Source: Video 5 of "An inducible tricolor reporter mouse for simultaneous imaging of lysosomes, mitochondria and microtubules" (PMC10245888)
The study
The authors build a Cre-dependent mouse reporter, ROSA-Kaleidoscope, that labels lysosomes (BFP-Lamp1), mitochondria (MLS-mKate2) and microtubules (EGFP-alpha-Tubulin) in the same cell, and use it to study organelles in native tissue, mainly the lung.

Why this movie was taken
It is part of the live-imaging test of the reporter. Sox9-CreER and tamoxifen, given to the mother 2 days earlier, switch on the reporter in scattered epithelial progenitors of embryonic mouse lung (taken at E12.5 or E13.5), kept as an explant at 37°C. One greyscale panel, most likely native MLS-mKate2 fluorescence (mitochondria). Spinning disc confocal, 40x air objective, deconvolved. 61 frames; the paper describes imaging over several hours, but the printed clock appears to run only 0 to 1 min, probably a software default, so the true interval is unsure. Scale bar appears to read 20 µm.

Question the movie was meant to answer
How do mitochondria behave over time in lung epithelial progenitors within living tissue?

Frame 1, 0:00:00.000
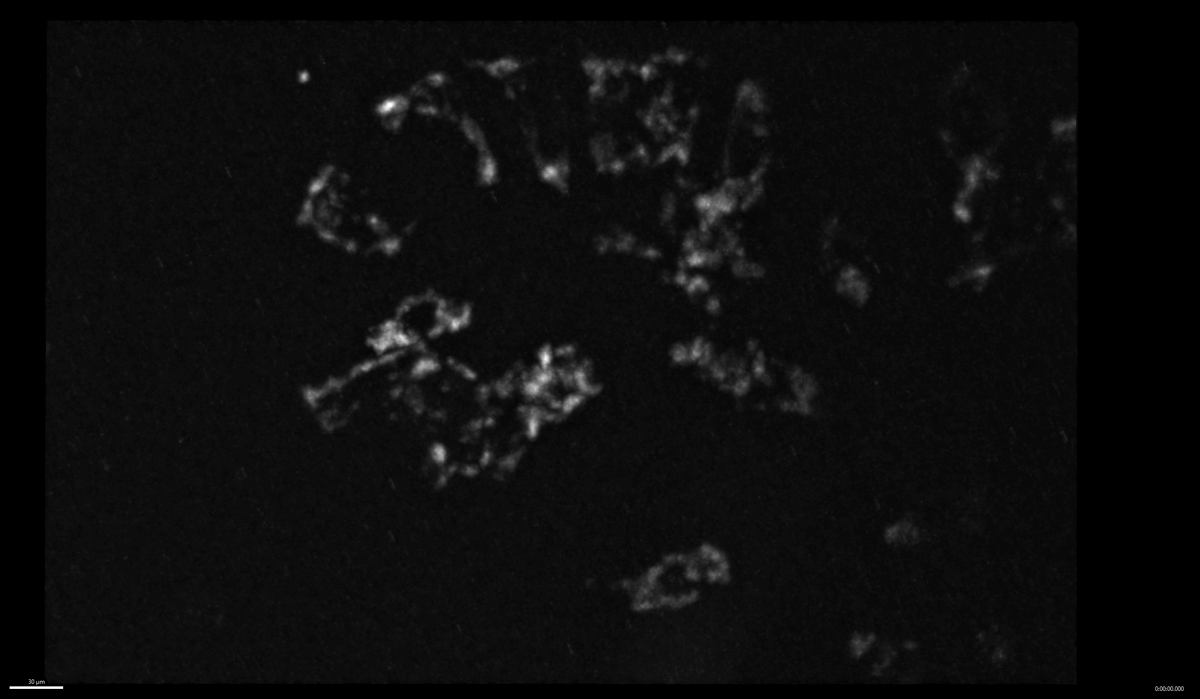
These are epithelial progenitors of an embryonic lung bud, which multiply and extend the branching airway. Sox9 marks the progenitors at the bud tips, and tamoxifen turned on the reporter in only some of them, so the dark areas between labelled cells probably hold unlabelled neighbours, mesenchyme or lumen. The signal is most likely mKate2 carried by a targeting sequence into the mitochondrial matrix, so it shows where mitochondria lie. In other cells, mitochondria travel along microtubules, fuse and divide, and are shared out at mitosis; the movie asks how much of this happens inside intact tissue.

At this moment the mitochondria form perinuclear networks of clumps and short threads. Several cells have a ring of mitochondria around a dark oval, most clearly the isolated cell low in the field, and that oval is probably the nucleus excluding them. Other cells are tall and narrow, as expected of a columnar epithelium: their mitochondria run in thin strands along the cell and gather at an end facing the central dark space. If that space is lumen, this end is apical, but one plane cannot settle it. No labelled cell is clearly in mitosis, and tissue blur makes separate organelles hard to tell from connected ones.

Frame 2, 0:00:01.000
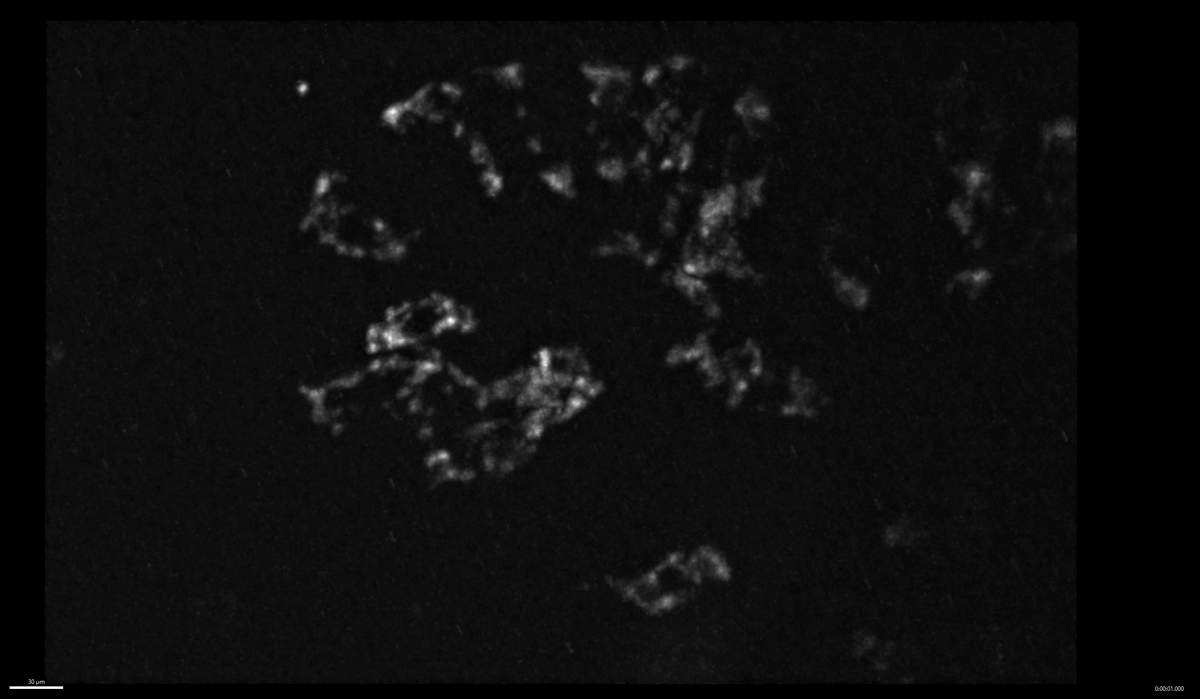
The progenitors are rearranging their mitochondria while keeping their overall layout. Nearly every labelled cell stays in place, and the dark ovals in the ringed cells persist; the tubulin reporter, recorded from the same field, leaves the same ovals dark, as nuclei would be. Around them, the clumps and threads have regrouped. At the upper border of the central dark space, one bent columnar cell keeps its nucleus in a pointed outer part and sends a process toward the space. In this process, a nearly continuous strand now looks like a row of separate clumps. The tubulin-filled process stays continuous, so the cell part itself has not left the plane; fission could do this, but so could mitochondria sliding apart or shifting in depth within it. The neighbouring tall cell has lost its faint strands from view yet keeps the cluster at its end facing that space, so this end accumulation is steadier than the threads behind it.

Motor-driven transport along microtubules, with fusion and fission, probably underlies the reshuffling, although small tissue movements and focus shifts contribute. Such widespread change is hard to fit into one second, so minutes probably separate these frames. No labelled cell is clearly dividing.

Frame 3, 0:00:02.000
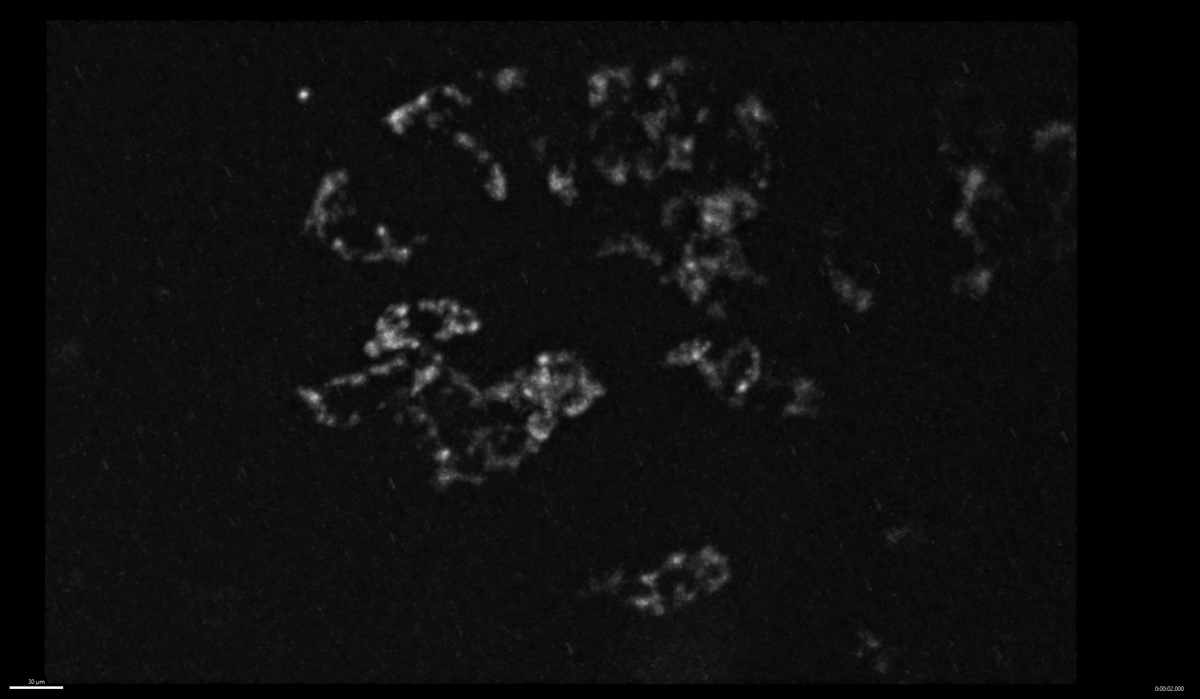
The progenitors keep reshuffling their mitochondria within nearly fixed cell positions, and the regrouping runs both ways. In the curved, narrow cell beside the central dark space, separate clumps have partly drawn together into longer bodies. This weakens fission as the explanation for the earlier break-up: reversible clustering, fusion, or strands bending in and out of the optical plane fit as well. The neighbouring tall cell still holds its mitochondria at the end facing that space.

In the ringed cell at the lower border of this space, the perinuclear network has opened into two groups flanking the dark oval, probably as mitochondria shifted around the nucleus. Just below it, a long strand now shows gaps. In the dense cluster nearby, a bright rod has given way to rounder clumps. The isolated cell low in the field keeps its ring, though clumps now cross the dark interior, probably lying above or below the nucleus. Two groups alone do not indicate mitosis, and no labelled cell is clearly dividing.

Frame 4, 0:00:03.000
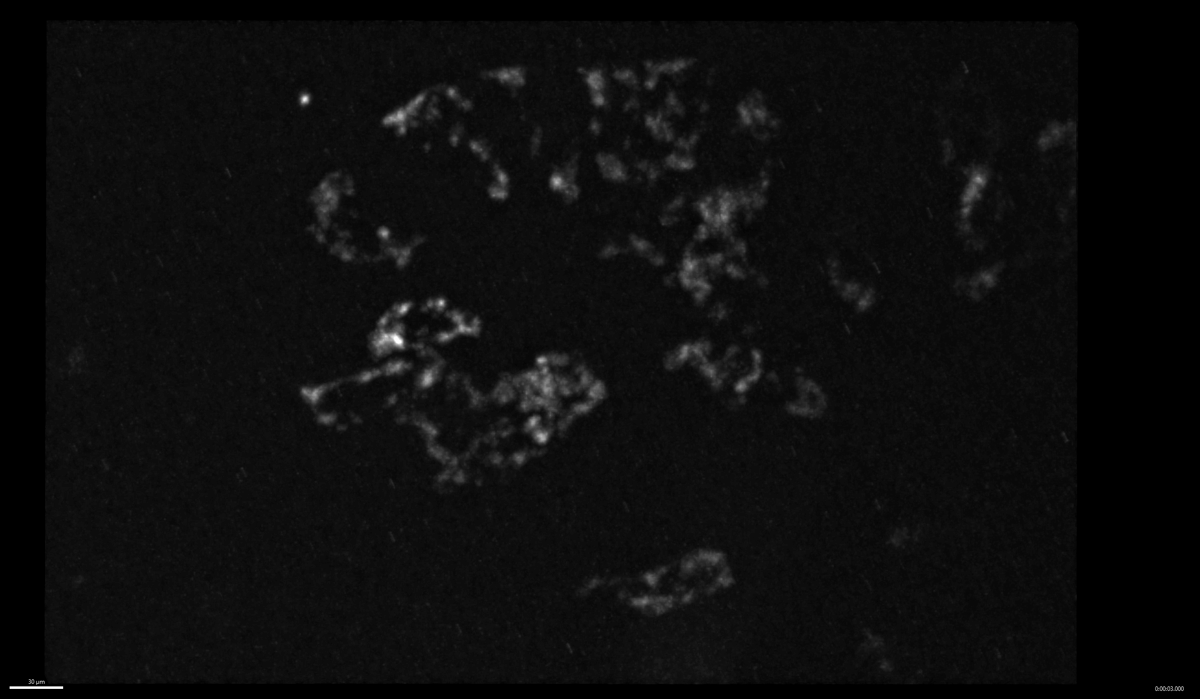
The progenitors keep remodelling their mitochondria around stable landmarks, and several of the last changes have reversed. In the ringed cell at the lower border of the central space, clumps again occupy the upper rim between the two flanking groups, while mitochondria on one side have gathered into a dense, bright mass. This return toward a ring argues further against mitotic partitioning and fits mitochondria moving around an interphase nucleus. The strand just below has largely closed its gaps, so those gaps need not have been fission.

In the dense cluster, a small loop of mitochondria now appears as separate clumps; fission, unfolding or tilting out of the plane could each explain this. The isolated low cell has a clearer dark centre again, which supports the idea that the clumps crossing it lay above or below the nucleus. The tall cell beside the space keeps its end cluster, so local rearrangement continues within a maintained polarity. No labelled cell is clearly dividing.

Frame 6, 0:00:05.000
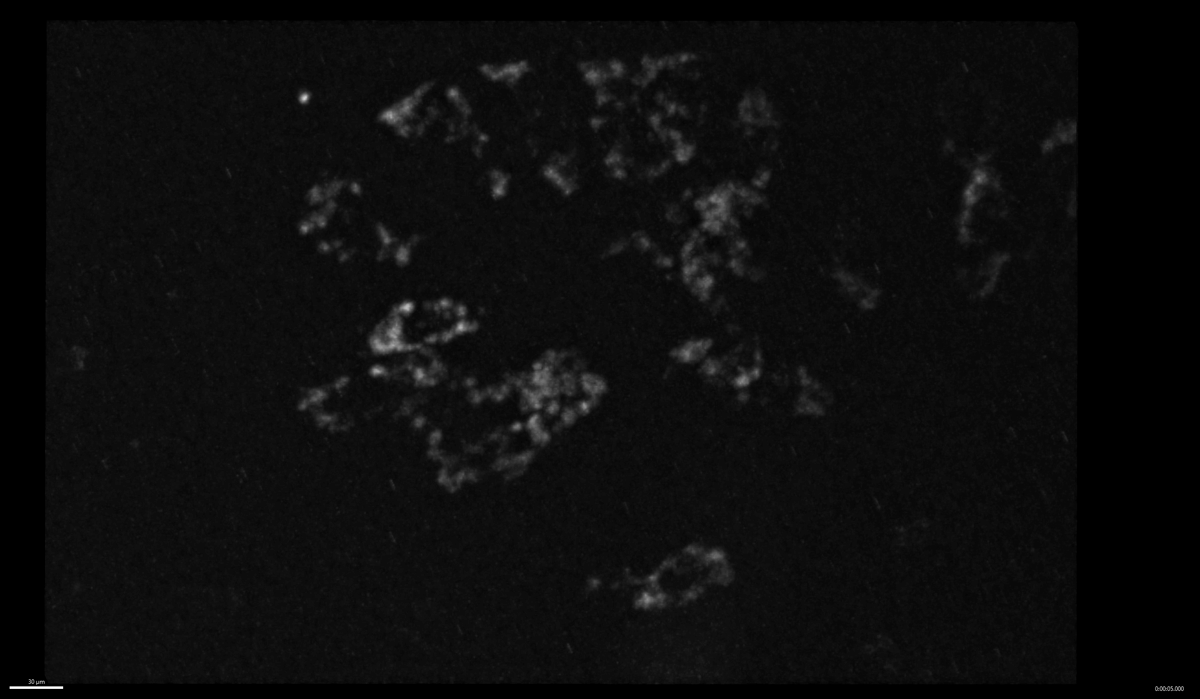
The progenitors are redistributing mitochondria again, and several threads now look like separate clumps. In the bent cell at the upper border, the strand in the process facing the dark space loses its middle stretch, leaving a small cluster at the tip and a wedge around the nucleus. Relative to tubulin, the process now holds about 0.6 times the mitochondrial signal of the cell body, where the two were about equal at the start. The tubulin-filled process remains, so its mitochondria seem to be thinning out rather than the cell leaving the plane. The strand below the ringed cell, which lines a neighbour's long nucleus, stays continuous at first, then loses its middle stretch while the tubulin band it follows stays whole; sliding or a shift in depth fits as well as fission.

In the left C-shaped cell, the arc breaks up more steadily into clumps, and the dense cluster looks more granular. Fission could contribute, perhaps as a response to imaging light; the general dimming is shared with tubulin, so it is probably mostly bleaching.

The ringed cell goes the other way: its bright mass spreads along the lower rim and nearly closes the ring, as expected if mitochondria move around an interphase nucleus. The neighbouring tall cell keeps its end cluster, perhaps through local anchoring. No labelled cell is clearly dividing.

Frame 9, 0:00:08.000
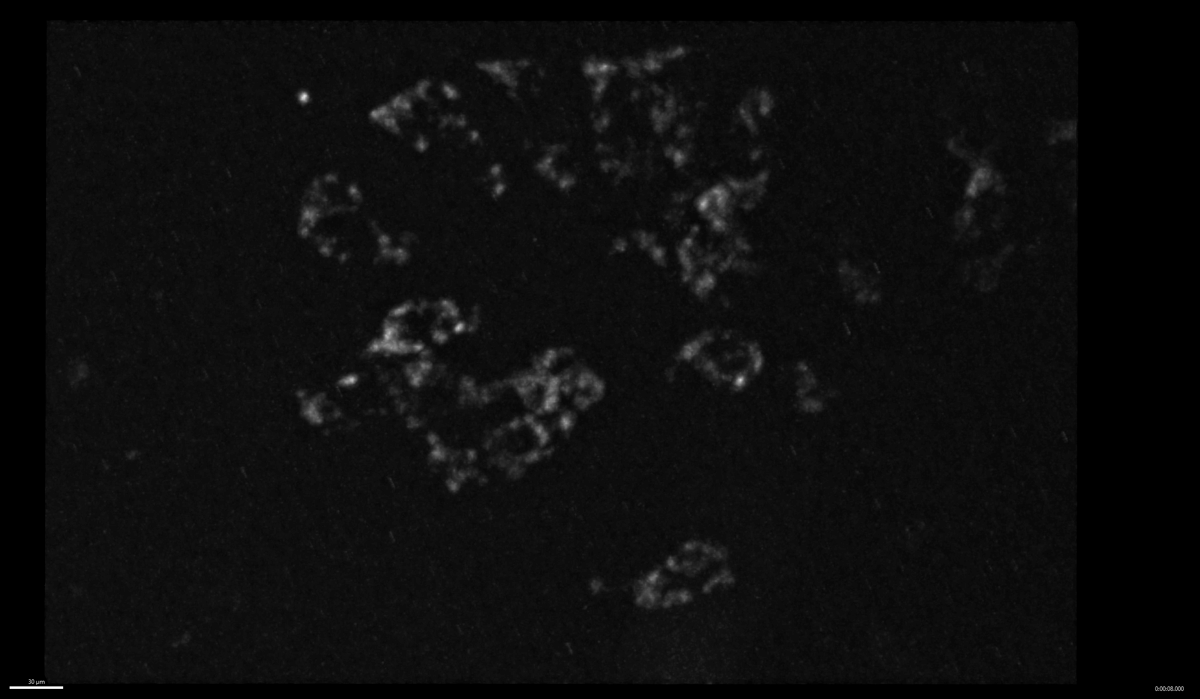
The progenitors are wrapping their mitochondria around nuclei that had only partial rims before. In the labelled cell on the far side of the central space from the ringed cell, a row of clumps first bows into an arc, then closes over successive frames into a ring around a dark oval. At the lower edge of the dense cluster, another dark oval gains a mitochondrial rim, in an elongated cell that tubulin separates from the brighter cell above it. Tubulin already outlined both ovals at the start of the movie, so these nuclei were in the optical plane all along and mitochondria probably moved around them; nuclear drift into the plane is not needed to explain either ring.

The original ringed cell instead opens its lower rim as mitochondria gather at the pole away from the space. The C-shaped cell's arc regains some continuity and briefly shows a thread toward its lower cluster, which lies in that cell's own process facing the space. Its earlier break-up thus did not last, which weakens the case for light-induced fission. No labelled cell is clearly dividing.

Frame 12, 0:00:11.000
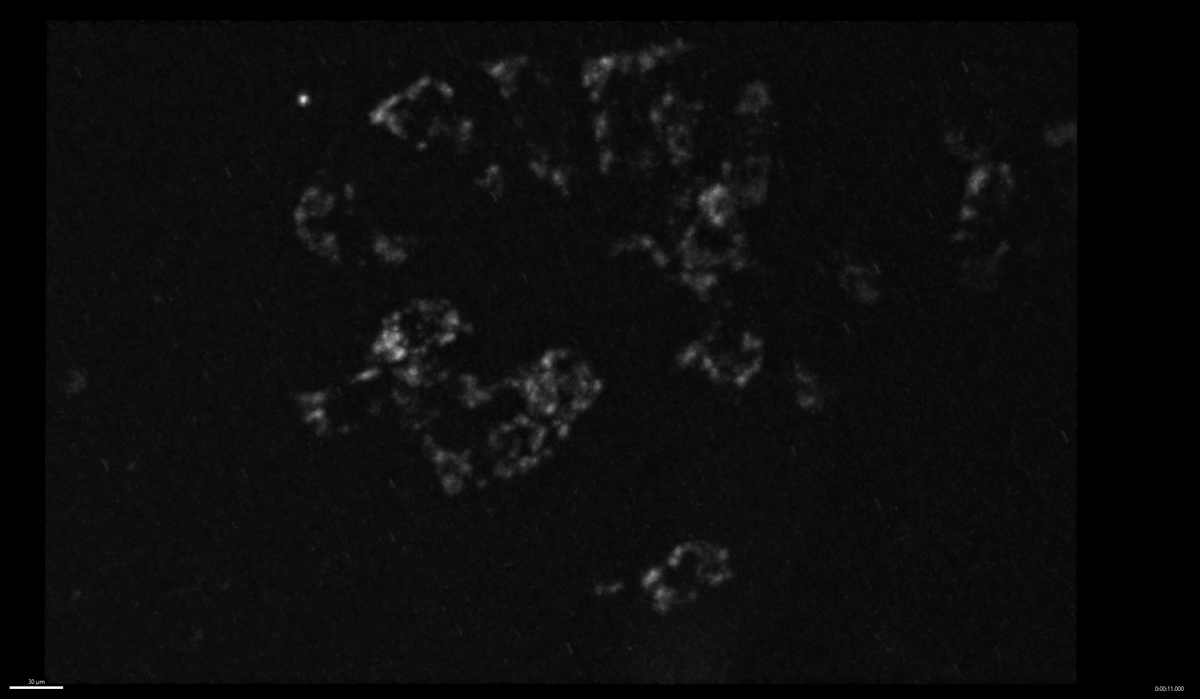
The progenitors keep moving mitochondria around their nuclei, and the rings open as readily as they close. In the cell across the central space, the recently closed ring loses its upper rim early and stays open while its tubulin-outlined nucleus stays in view, so the closure was a passing arrangement of mitochondria. The original ringed cell shows a steadier trend: mitochondria pack into a dense mass at the pole away from the space, whose share of the cell's signal rises from about half to two thirds while its share of tubulin hardly changes. Finer clumps partly cover the dark centre, probably above or below the nucleus.

Beside that pole, a bright short rod shifts stepwise toward the mass. It lies in the rim of the adjoining lower cell, not in the ringed cell, and coincides with a large LAMP1-positive body. A mitochondrion and a lysosome may be moving together, or the lysosome may hold mitochondrial protein.

The C-shaped cell loses most of its inner clumps but keeps its outer arc, which fits mitochondria shifting in depth. In the pointed outer part of the bent cell, clumps resolve into a V of strands, perhaps by alignment or fusion, while the process facing the space keeps only a small tip cluster. With threads forming here, general fragmentation looks unlikely. No labelled cell is clearly dividing.

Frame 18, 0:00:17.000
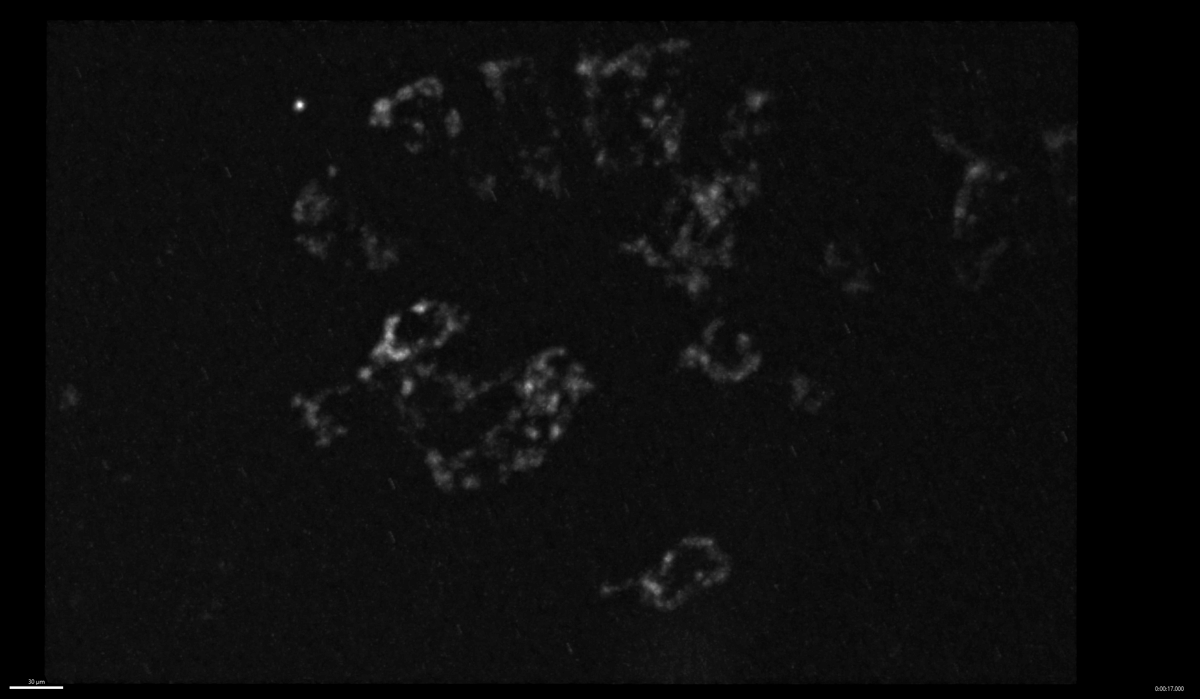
The progenitors are drawing their mitochondria closer to the nucleus and out of the parts that face the central space. In the bent cell, the process toward the space has fallen to about a quarter of the cell body's mitochondrial signal relative to tubulin, although tubulin still fills it to the tip; mitochondria have probably withdrawn toward the nucleus or been lost locally. The neighbouring tall cell's end cluster has also faded, to no more than its share of cytoplasm.

In the original ringed cell, the dense mass at the pole away from the space tightens into a narrow bright band but still holds about 60% of the cell's signal, while the dark centre clears and the rim elsewhere becomes thin and nearly continuous. The isolated low cell also shows a thin rim, and its outlying clump now joins the ring by a thin strand; tubulin shows a faint process there, so mitochondria lie inside a process of that cell.

The cell across the central space reshapes its network into a cup open toward one side. The dense cluster goes the other way: its lower nuclear rim breaks into clumps, and its two rings become hard to trace. Neighbours thus change in opposite directions, which argues against a uniform focus shift or general fragmentation. No labelled cell is clearly dividing.

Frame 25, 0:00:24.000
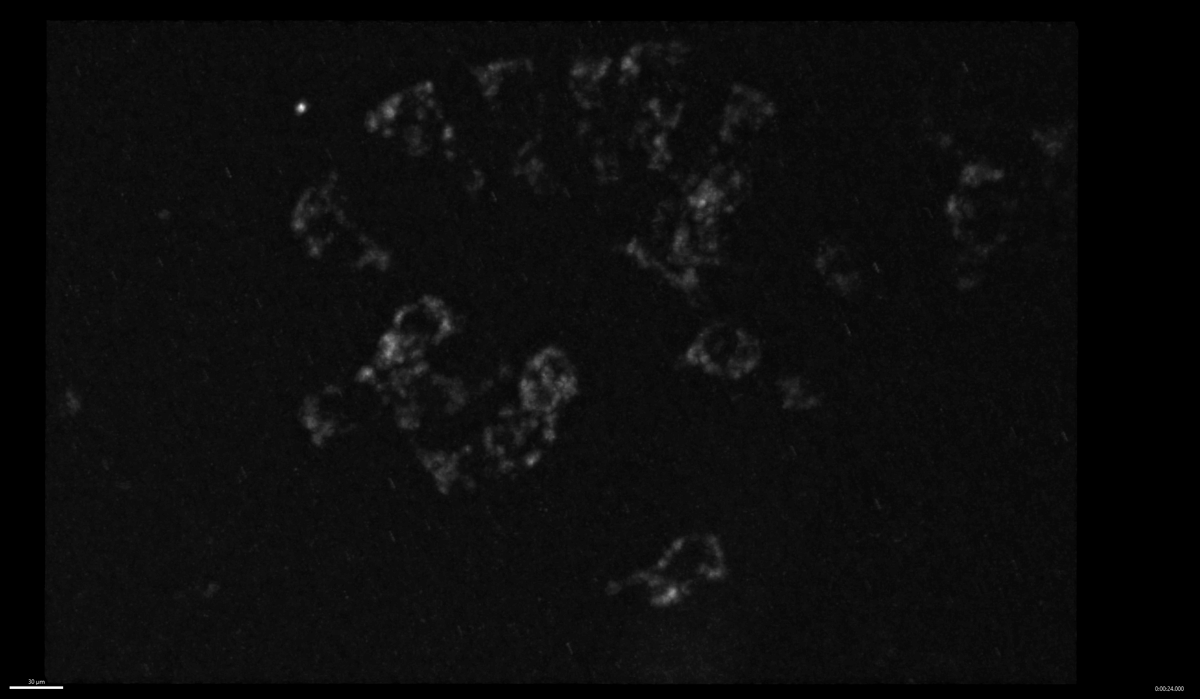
The progenitors keep mitochondria massed on one side of some nuclei while closing rims around others. In the original ringed cell, the compact band spreads step by step into a broad mass at the same pole, which still holds just over half of the cell's signal against about a third of its tubulin. The mass has kept its place and changed mainly in compactness, so this pole looks like a standing site. A large LAMP1-positive lysosome sits there too. In other columnar epithelia, microtubule minus ends are anchored apically (PMC5356440), so if the central space is lumen, this pole is basal and an organizing centre is not the obvious reason. The isolated low cell also gathers mitochondria late, beside its thin process, as its rim opens.

The cell across the central space rebuilds its upper rim and keeps it for several frames, longer than its earlier closure. The dense cluster resolves into a compact, rounded network above a separate open ring, and tubulin confirms at least two cells: a round one and an elongated one whose process curls past it. Tubulin now fills the round cell without a clear nuclear gap, so the plane may pass above or below its nucleus. With no sister groups or two-pole spindle to be made out, I would not call it mitotic. Overall dimming affects tubulin as strongly, so it reflects bleaching rather than mitochondrial loss.

